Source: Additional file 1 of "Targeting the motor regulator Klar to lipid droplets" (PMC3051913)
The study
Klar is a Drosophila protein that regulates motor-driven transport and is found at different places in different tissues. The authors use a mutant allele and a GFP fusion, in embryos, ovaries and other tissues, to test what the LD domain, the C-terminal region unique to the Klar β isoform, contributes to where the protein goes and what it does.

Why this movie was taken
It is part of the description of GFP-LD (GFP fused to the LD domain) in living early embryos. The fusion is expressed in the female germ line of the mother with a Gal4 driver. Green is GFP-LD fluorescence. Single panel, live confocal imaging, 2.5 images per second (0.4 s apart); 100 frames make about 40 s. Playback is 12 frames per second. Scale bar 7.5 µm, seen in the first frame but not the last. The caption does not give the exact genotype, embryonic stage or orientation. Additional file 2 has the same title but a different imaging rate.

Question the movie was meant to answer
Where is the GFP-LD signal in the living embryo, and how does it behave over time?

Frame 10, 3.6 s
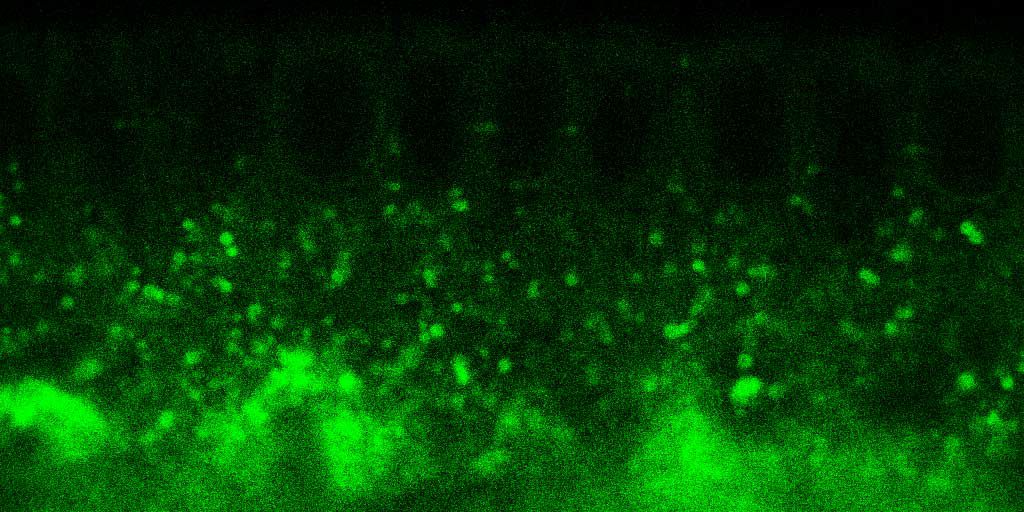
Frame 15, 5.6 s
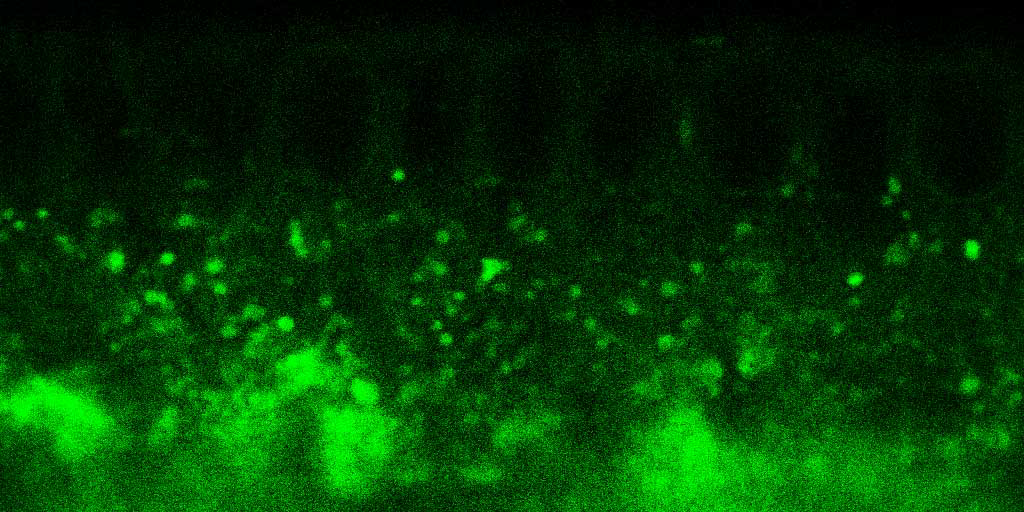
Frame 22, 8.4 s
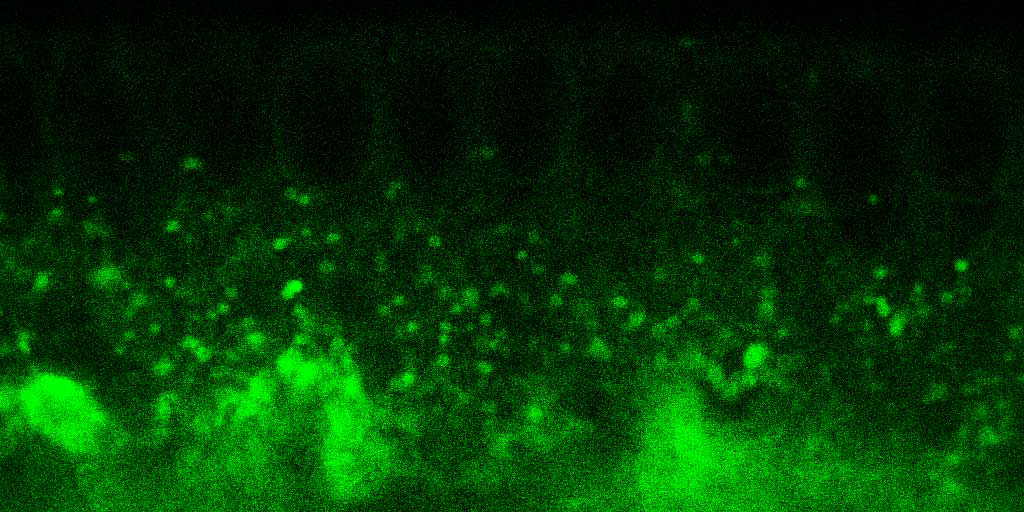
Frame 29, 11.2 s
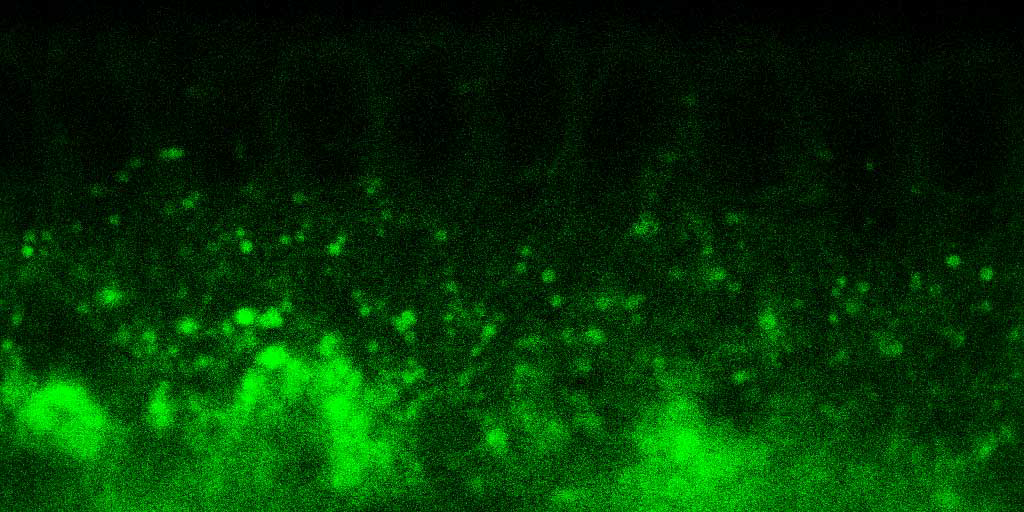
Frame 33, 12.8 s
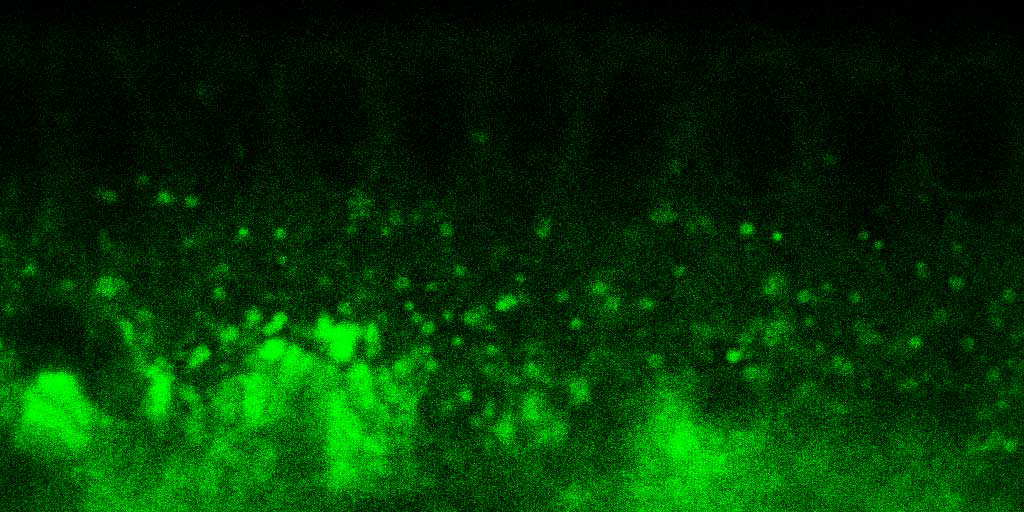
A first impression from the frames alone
Rings and arcs of GFP-LD spots form repeatedly at nearly the same site. At one place beside the mass the frames show a compact clump and ring (3.6–4.4 s), a crescent around a dark centre (8.4–8.8 s), spots around a dark area (13.2–14.4 s) and a small ring again (about 28.0 s). The notes describe these separately. Recurrence suggests a lasting unlabelled body that droplets visit, rather than chance packing (inference). The coat is remade within seconds, so any contact would be weak and reversible. From other work, droplets can coat glycogen granules when Jabba is absent but not in wild type, so a comparable association here would be unexpected.

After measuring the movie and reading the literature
Droplet arcs recur, but no lasting core shown
Glowing fat droplets in one fly embryo briefly bunch into clumps and arcs beside a bright mass, but ring shapes there are no more frequent than shuffled droplet positions give, and the dark centres do not stay put, so no hidden body that droplets keep visiting is needed.

What could not be tested comes first. There is no volume imaging, no yolk or glycogen marker and no embryo without GFP-LD, so the identity of any dark body and any contact with it are untested. The evidence is one site in one embryo.

Lipid droplets in the early Drosophila embryo are about half a micrometre wide, run back and forth, and gather above the yolk. The reader proposed that at one place they repeatedly coat an unseen body.

The shapes are partly there. All four claimed episodes show clumped or curved spots: a 1.8 µm clump (frames 8-14), a V (16-24), a branched chain (34-44) and a C-shaped trio (70-71). None is a clear closed ring. Measured dark centres shift about 4 µm, and frames 12 and 71 have no resolved interior minimum.

Test one, a persistent core: the V-centre is up to 2.35 times the local median earlier on, so no fixed dark core exists. A real dark pocket lies below the arcs for about 10 s, but it was bright before and after, and the V opens away from it.

Test two, recurrence: ring-like geometry recurs in at most 55% of 65 frames, against 31-86% in other windows. Eight shuffles slightly below the real spot density gave 45-55% and eight slightly above gave 55-69%. Chance packing at this density therefore gives the observed frequency. The detector found 40 of 40 implanted rings.

Test three, a moving body: results are mixed and partly go against me. Frames 36-64 contain a path darker than 92-96% of controls. The full path from frame 22 to 70 is darker than 91-94% of controls if the body may move 3 px per frame, but only 38-39% at 2 px. The result depends on speed and on endpoints chosen after looking, whereas an implanted body beat every control. I keep 8% for a lasting body, of which most is the weak-contact reading.

Additional file 2 shows similar ring-score frequencies through its droplet layer. 

The source paper shows GFP-LD rings on single droplets (Figure 6D; text) and several-micrometre unlabelled voids among deep droplets (Figure 5C), but the passages read do not discuss multi-droplet rings. The nearest opened study reports droplets sticking to glycogen in Jabba-null but not wild-type embryos (PMC10449164). Yolk granules in mauve mutants are a second parallel (PMC8024676).

My inference is transient crowding in one plane (about 83%). The recurring coat is not supported, and nothing is left as new.

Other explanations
1. One lasting unlabelled mobile body (yolk or glycogen) briefly touched by droplets, about 8%. For: the dark paths above; the dark pocket at (718-735,400) ranks 1-5 among minima in the averages of frames 8-24 and 25-44. Against: the path result depends on allowed speed and on which frame-36 centre is used (frames 36-64: 6-7% of controls as dark for one centre, 31-41% for the other); frames 22-36 at 2 px/frame are ordinary (80-84% of controls as dark); an implanted body beat every control. The pocket was bright in frames 6-10 (2.07x) and from frame 46 (about 1.5x or more), and the V opens away from it, wrong for a coat (curvature by eye).
2. Different unlabelled bodies passing through, about 5%. For: round voids in Figure 5C and at the left of this movie. Against: no sharp round edge at the site.
3. Cohesive droplet cluster tumbling, about 3% as the whole story. For: the clump holds for about 2.5 s. Against: it splits at frames 15-16 and cannot be linked to later groups.
4. Noise or scan artefact, under 1%: the clump is bright and continuous.

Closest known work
Nearest: PMC10449164 (opened at passages): LDs adhere to glycogen granules in Jabba-null embryos, not in wild type. Same: early Drosophila embryo. Different: mutant, glycogen stain; here no marker and no demonstrated body. Nothing is left as new.
PMC8024676 (opened at passages): wild-type yolk granules 2.38 µm, distinct from LDs of about 0.5 µm; in mauve mutants Nile Red collects around enlarged granules. Different: mutant, fixed.
PMC3051913 (source, opened): single-droplet rings and Figure 5C voids.
PMC6089599 and PMC2582182 (not opened, abstracts only): background.

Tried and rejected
A loose ring detector saturated everywhere. The first shuffle clipped texture. The long-range shuffle put in too many spots (52 against 37). The first local shuffle was one run, slightly too dense; a check replaces it with 16 runs on either side of the real density. The first implanted-ring control failed because the core rule removed the implants (corrected). The first path test used an endpoint on the bright clump (redone). The 1e6 value in a check only means the endpoints were too far apart at that step.

